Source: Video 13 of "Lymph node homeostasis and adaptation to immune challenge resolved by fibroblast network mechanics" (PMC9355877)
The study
The authors study the mechanics of mouse lymph nodes at rest and after immunization. They cut the network of fibroblastic reticular cells (FRCs) with a laser in live lymph node slices, and compare control mice with mice whose FRCs lack the surface protein podoplanin.

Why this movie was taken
It is the control (Pdgfra-mGFP, podoplanin present) for the podoplanin-deletion comparison, 5 days after immunization; the matching experiments used ovalbumin in complete Freund's adjuvant. Green is membrane-targeted GFP made by PDGFRα-expressing fibroblasts (FRCs); other cells and matrix are not labelled. One panel, a single channel on a multiphoton microscope, from a 200 µm thick vibratome slice kept at 37 °C. The yellow line marked "1" is the cut site, placed on a connection between FRCs away from cell bodies; a pulsed 760 nm laser cuts there in one z-plane 1 s after imaging begins. About 0.52 s per frame, 50 frames, about 25 s in all; no clock is printed. Scale bar 10 µm.

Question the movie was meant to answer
What do the cut connection and the surrounding network do after the laser cut, how fast and how far?

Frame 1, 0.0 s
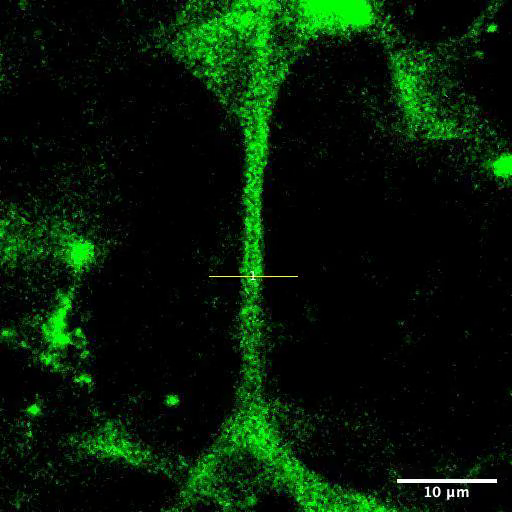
Fibroblastic reticular cells (FRCs) build the lymph node's scaffold, joining through long processes into a network that lymphocytes crawl along. In other work, FRCs ensheathe collagen-rich conduits and pull on the network with actomyosin, which podoplanin promotes by linking to the cortex through ERM proteins and activating RhoA. Dendritic cells carrying CLEC-2 can block that signal, letting the network relax as the node swells. Here podoplanin is present and the node is five days into its response, so the network is probably stretched by added lymphocytes while its FRCs still contract.

The network is intact before the cut. Membrane GFP shows one FRC connection, about 2 µm wide and 25–30 µm long, running unbroken between a broad, web-like expansion at one end and a junction at the other, where it splits into two diverging branches. Its straight course and flared ends fit a strand pulled from both sides, but shape alone cannot prove tension. The dark spaces beside it are probably packed with unlabelled lymphocytes.

Cutting at the marked line, away from cell bodies, tests this: a strand under tension should spring apart, with initial recoil speed reflecting tension relative to local drag. Any conduit matrix inside, invisible here, could also bear load.

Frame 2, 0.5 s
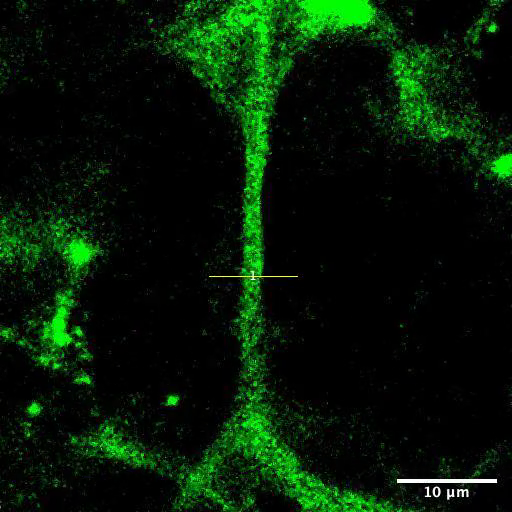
The FRC network is still uncut, and the strand holds its length: membrane GFP runs unbroken through the marked site, with no gap or bulge, and both the web-like expansion and the branched junction stay essentially in place. Over half a second the forces on this connection are therefore close to balanced. That fits steady actomyosin pull resisted by neighbouring FRCs and perhaps by matrix, but a slack strand at rest would also keep still, so tension remains untested.

The small differences in the lower strand and its branches show no consistent direction along the strand and could come from scan noise or slight tissue or focal movement. They set the baseline: spontaneous FRC remodelling is negligible on this timescale, so a rapid, opposed retraction of the two sides after the cut could be attributed to release of stored tension rather than to ordinary cell movement.

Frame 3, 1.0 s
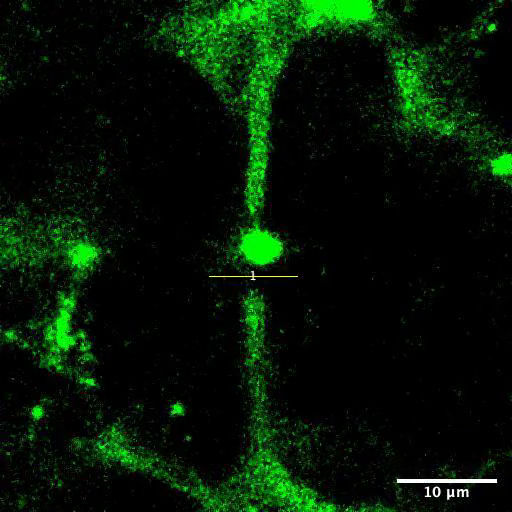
The laser has severed the FRC connection, and the network on both sides is already pulling away: strong evidence that the strand carried tension. Membrane GFP is missing across about 2.5 µm at the cut. Ablation alone could open that gap, but not the displacement of the uncut junction, which has moved roughly 4 µm from the cut and slightly sideways within half a second, while nearby GFP-positive fragments shift 1 µm or less. Its branches probably still pull on it now that the opposing load is gone. The web-like expansion moves the opposite way by only about 0.5–1 µm, so it may be better anchored or stiffer.

A saturated, roughly 4 µm body caps the expansion-side stump, which already narrows just behind it. It could be collapsed membrane or laser-induced luminescence or debris, so it is not a safe measure of retraction. The junction-side stump lags behind its own junction: its end lies only 1.5–2 µm from the cut line, so the process has lengthened, and its base turns thin and dim as if drawn out. Drag from packed lymphocytes or an incompletely cut core probably holds the free end back; a tilt out of plane could add to the dimming. This speed fits elastic release of stored actomyosin and possibly matrix tension, not new contraction; podoplanin's share requires the deletion comparison.

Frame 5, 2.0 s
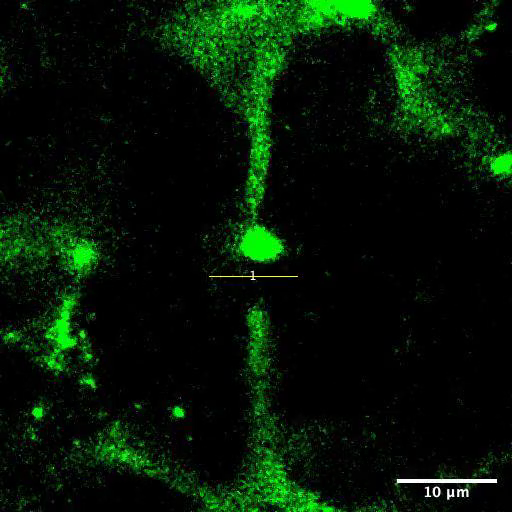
The cut FRC strand is still recoiling, but more slowly, as expected when stored elastic tension is spent against drag from packed cells and the surviving attachments. The junction-side stump draws back about 1 µm in the first half-second and roughly 0.6 µm in the next, widening the membrane-GFP gap from about 2.5 to 4.5 µm. This later widening cannot be put down simply to the pulse, so it supports mechanical release over ablation alone.

The junction itself moves only about 0.3–0.6 µm farther from the cut, so most of the stump's retreat is now its own shortening: the process that was drawn out when the junction sprang away is catching up with it. Elastic recoil of a stretched process against drag would do this without new contraction. The isolated fragment nearby follows the junction by about 0.3 µm, while the expansion moves little or the opposite way, which argues against whole-slice drift. On the other side, the saturated body retreats only about 0.3 µm and the full-width strand behind it by about 0.5 µm, while the web-like expansion nearly holds its place, again suggesting firmer anchorage there. Neither stump shows regrowth.

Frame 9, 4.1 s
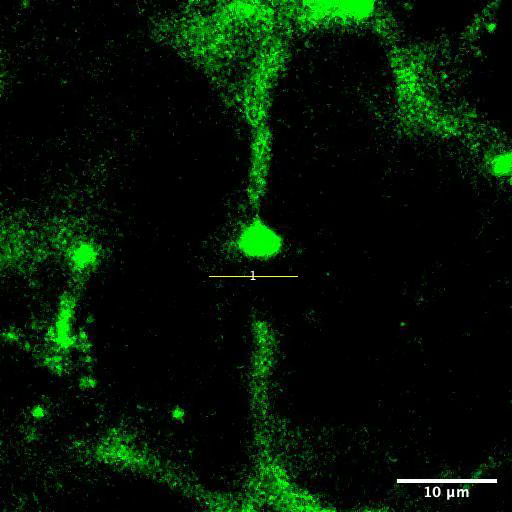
The FRC network is now creeping toward a new force balance. The junction-side stump retreats about 1.5 µm over these two seconds, roughly 0.7 µm/s and about half its earlier pace, and the membrane-GFP gap widens from about 4.5 to a little over 6 µm. This slowing in small steps fits viscoelastic relaxation: the surviving branches probably still pull, resisted by packed lymphocytes and neighbouring connections. Fresh actomyosin contraction could contribute to this slower phase, but nothing here requires it.

The branched junction gives way by only about 0.5 µm or less, so the severed process is mostly shortening itself and has now caught up with the junction's displacement. The nearby isolated fragment moves only about 0.2 µm, which again rules out slice drift as the main cause.

On the expansion side, the saturated body retreats about 0.4 µm and becomes teardrop-shaped, with a narrow neck toward the strand. The full-width strand behind it draws back farther, by about 1 µm, so this stump is shortening too and the neck is lengthening. The body therefore appears attached, which favours collapsed membrane or fused remnant over loose debris, but it understates how far the stump has recoiled. The gap shows no bridging or regrowth.

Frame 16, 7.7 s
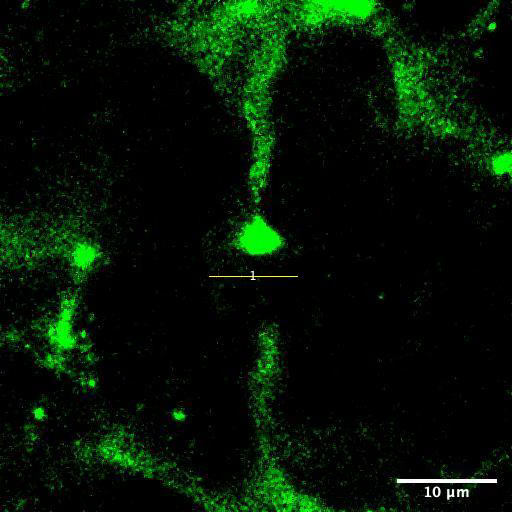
The FRC network is still opening, but much more slowly. The membrane-GFP gap grows from a little over 6 to about 7 µm in 3.6 s, roughly 0.25 µm/s compared with nearly 1 µm/s over the previous two seconds. This fits a viscoelastic network that has spent most of the released tension. If fresh contraction were driving the retraction, one would expect it to persist or speed up, although weak actomyosin pulling could still sustain this creep.

The junction-side stump retreats about 0.7 µm, more than the roughly 0.2 µm drift of the isolated fragment, and its tip swings sideways by about the same amount; the junction follows by less. Without its opposing attachment, the process probably yields to uneven pull from the surviving branches or to pressure from unlabelled lymphocytes.

On the expansion side, the saturated body creeps about 0.3 µm toward the web-like expansion and the full-width strand about 0.6 µm, so the thin neck joining them grows longer. Neither stump extends into the gap, so repair has not visibly begun.

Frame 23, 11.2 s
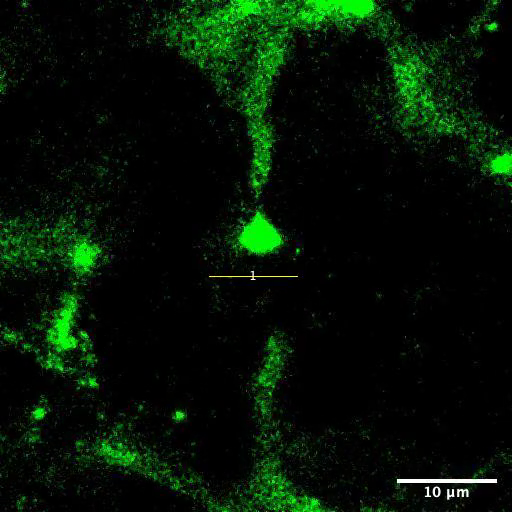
The recoil continues at its slow pace: the junction-side FRC process draws back by another 0.6–0.7 µm, while its tip swings progressively sideways by about as much. The membrane-GFP gap widens to about 8 µm, still at roughly 0.25 µm/s, so the slow phase is not yet finished.

The junction itself hardly moves now, and the tip shifts more than the base, so the process is bending and shortening rather than being towed. Having lost one end, it probably yields to lingering viscoelastic or cortical actomyosin tension and to pressure from unlabelled lymphocytes; its fainter, tapering tip could also be tilting out of the plane. The isolated fragment nearby holds still, which rules out slice drift.

On the expansion side, the saturated body and web-like expansion move about 0.2 µm or less, but the full-width strand draws back about 0.4 µm along its lengthening neck. That side is therefore relaxing as well, only by smaller steps. The neck persists, and neither stump grows into the gap.

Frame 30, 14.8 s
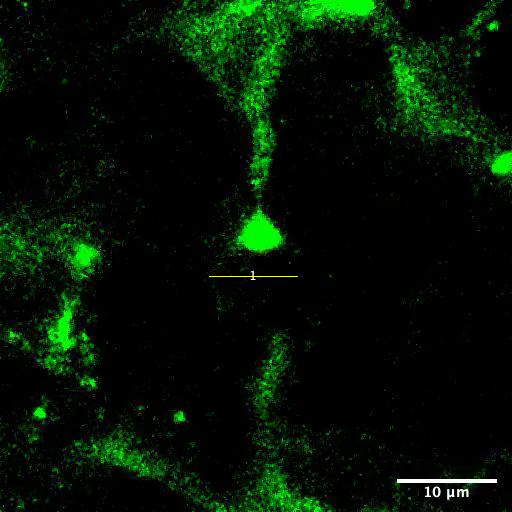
The FRC network has nearly stopped opening. The membrane-GFP gap grows by only about 0.3 µm over 3.6 s, to a little over 8 µm; at about 0.1 µm/s this is less than half the previous pace, and both sides contribute. Released tension is probably now almost balanced by the surviving attachments and surrounding packed cells. Sustained, strong contraction along the cut strand should have kept widening the gap at its earlier rate, so the decay favours viscoelastic relaxation, although steady actomyosin tension may still hold the new shape.

The junction-side process still leans slightly, its tip drifting sideways by roughly 0.3 µm, so its free end has not fully settled. Membrane GFP fades a little further along its base near the junction while the distal part stays bright. This base has been thin and dim since the junction sprang away, so it is probably a drawn-out stretch of the process, perhaps also tilting out of the single imaged plane; bleaching alone would not dim one segment selectively.

The expansion-side stump keeps its thin neck and attached saturated body, and its full-width end slips back about 0.2 µm. Neither side sends a process into the gap.

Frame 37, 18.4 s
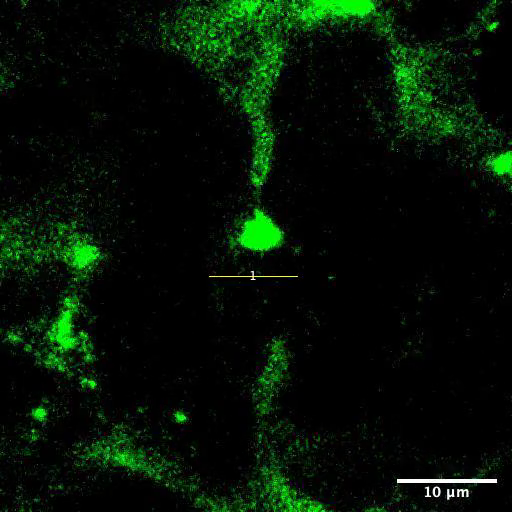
The FRC network is close to rest, with at most a slow residual creep. The junction-side stump draws back about 0.2 µm over 3.6 s, and the expansion-side body by about 0.1 µm, so the membrane-GFP gap reaches roughly 8.5 µm. That is no more than the flicker of the faint tip from frame to frame; the steady creep of the brighter body on the other side is easier to trust. The tip's sideways drift has nearly ended, so the free process has probably settled against its surroundings.

A rate near 0.1 µm/s or less, after several micrometres in the first half-second, fits the slow tail of viscoelastic relaxation. Weak actomyosin shortening of the stump could look the same.

On the expansion side, a thin, dim neck still links the strand to the saturated body, and the full-width strand has slipped back a further 0.2 µm or so. The damaged end has therefore not visibly detached, but the strand is still drawing away from it. Neither stump extends into the gap; rebuilding a connection probably needs minutes or longer.

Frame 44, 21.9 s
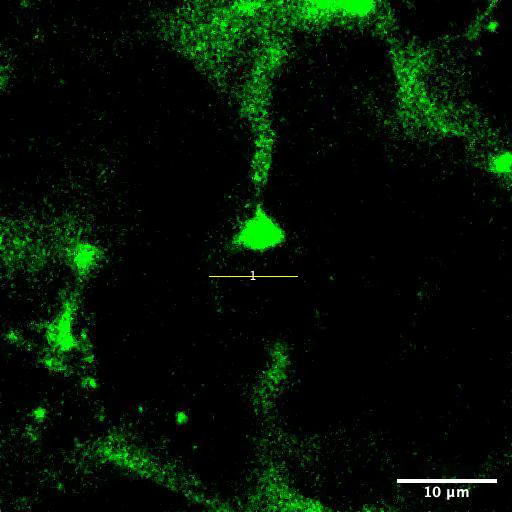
The FRC network has still not quite come to rest. The junction-side stump draws back about 0.2–0.5 µm over 3.6 s, depending on where its faint edge is placed, and the membrane-GFP gap reaches about 9 µm. At 0.1–0.2 µm/s this is the same slow tail as before. The expansion-side body creeps by less than 0.1 µm and the full-width strand behind it by about 0.1 µm, so that end has almost settled. Most of the released tension was spent in the first few seconds, and the surviving attachments, cell cortex and packed lymphocytes probably now hold most of the new shape. Weak actomyosin shortening of the free process could add to this late creep, and near-stillness does not mean zero force.

The free process keeps its slight bend, and its base near the junction remains dim, so it is probably still drawn thin there or partly outside the imaged plane. On the other side, the thin neck still tethers the saturated body. Neither stump sends membrane into the gap, so elastic relaxation is finishing without visible repair.

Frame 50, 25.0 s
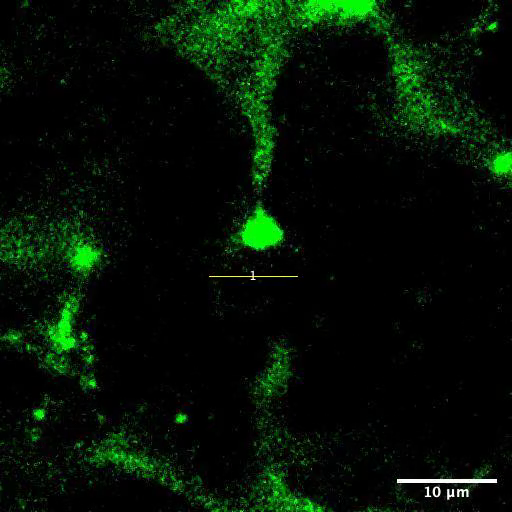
The FRC network holds its new shape: over these last 3 s neither stump shifts by more than the flicker of its faint edge, and the membrane-GFP gap lies between about 9 and 9.5 µm. Junction-side creep is now below what can be resolved, although the saturated body still edges back by about 0.1 µm, so relaxation may not be complete. Whatever tension remains is nearly balanced by the surviving attachments and packed lymphocytes.

Over the whole movie, most of the displacement came within about 3 s of the cut, with the rest in a decaying tail. This points to a prestressed, viscoelastic FRC network. The response was lopsided in the network: the branched junction moved more than 5 µm and the web-like expansion only about 1 µm, probably because the expansion is better anchored. Yet both cut processes recoiled; the full-width strand on the expansion side drew back about 3 µm behind its tethered body. No process enters the gap, so repair, if it happens, is slower than this recording. Podoplanin's contribution, and that of any conduit matrix, cannot be separated in this control alone; the initial recoil speed is the value to compare with podoplanin-deleted FRCs.

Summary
FRCs form the lymph node's load-bearing scaffold, and this movie shows that one of its strands carried tension five days after immunization. Actomyosin, promoted by podoplanin in other work (PMC8325952), probably supplies much of that pull; conduit matrix may share it. The uncut strand was steady from 0 to 0.5 s. At 1.0 s the laser had severed it, and the branched junction on one side had already jumped about 4 µm away, while the web-like expansion moved 0.5–1 µm the other way. The membrane-GFP gap, measured from the saturated body to the opposite stump, reached about 4.5 µm at 2.0 s, a little over 6 µm at 4.1 s, 7 µm at 7.7 s and 8 µm at 11.2 s. It then crept to 9–9.5 µm, at about 0.1 µm/s or less. This fast-then-slow course fits a prestressed, viscoelastic network relaxing against its attachments and packed lymphocytes. The freed junction-side process was first drawn out, then shortened and bent sideways. The expansion-side strand drew back about 3 µm behind the body. No process crossed the gap.

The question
The movie answers it clearly for this one strand. The cut ends separated and the network moved with them: compare 0.5 s with 1.0 s, then 2.0, 7.7 and 25.0 s. The junction averaged at least about 7 µm/s in the first half-second. The gap widened at about 2 µm/s over the next second, just under 1 µm/s until 4 s, 0.25 µm/s until 11 s and about 0.1 µm/s after that. Initial speed is only partly resolved, because one frame spans the cut and the ablated length and saturated body blur the stump edges. In vivo cuts elsewhere also gave immediate recoil, nearly twice as fast at days 4 and 8 of inflammation as at rest (PMC9355878). Recoil shows tension, but drag prevents converting speed to force. Podoplanin's role needs the deletion movies and many cuts.

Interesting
1. The recoil was lopsided in the network but less so in the cut ends. The junction moved more than 5 µm in all and the expansion about 1 µm, yet the expansion-side strand itself shortened by micrometres. A strand in balance should pull equally on both ends, so the expansion is probably stiffer or better anchored. I am confident of the motion, less so of the cause. Cutting many strands at both ends, with collagen and cell bodies imaged in three dimensions, would test it.

2. The junction outran its own stump. At 1.0 s it had moved about 4 µm but the stump end lay only 1.5–2 µm from the cut line; the end caught up by about 4 s. Drag on the free process, or a core not fully cut in one z-plane, could hold it back, and its thin, dim base fits stretching; tilt out of plane is possible. A GFP fragment about 8 µm beside the strand also moved roughly 2 µm in the junction's direction, so packed lymphocytes, matrix or a hidden FRC link may transmit strain. Moderately sure; faster three-dimensional imaging with lymphocytes and matrix labelled would tell.

3. The expansion-side strand thinned to a neck behind the saturated body from the first frame after the cut, and the full-width strand kept drawing back from it. Similar bright bodies form at other cuts in this study, with and without podoplanin, and strands there pull away and leave them behind. The body is therefore probably a product of the pulse still tethered here by membrane, or by an exposed conduit core with FRC membrane sliding off. Low confidence on the tether; collagen imaging, a membrane-repair reporter and spectral checks for laser-induced luminescence would separate these.

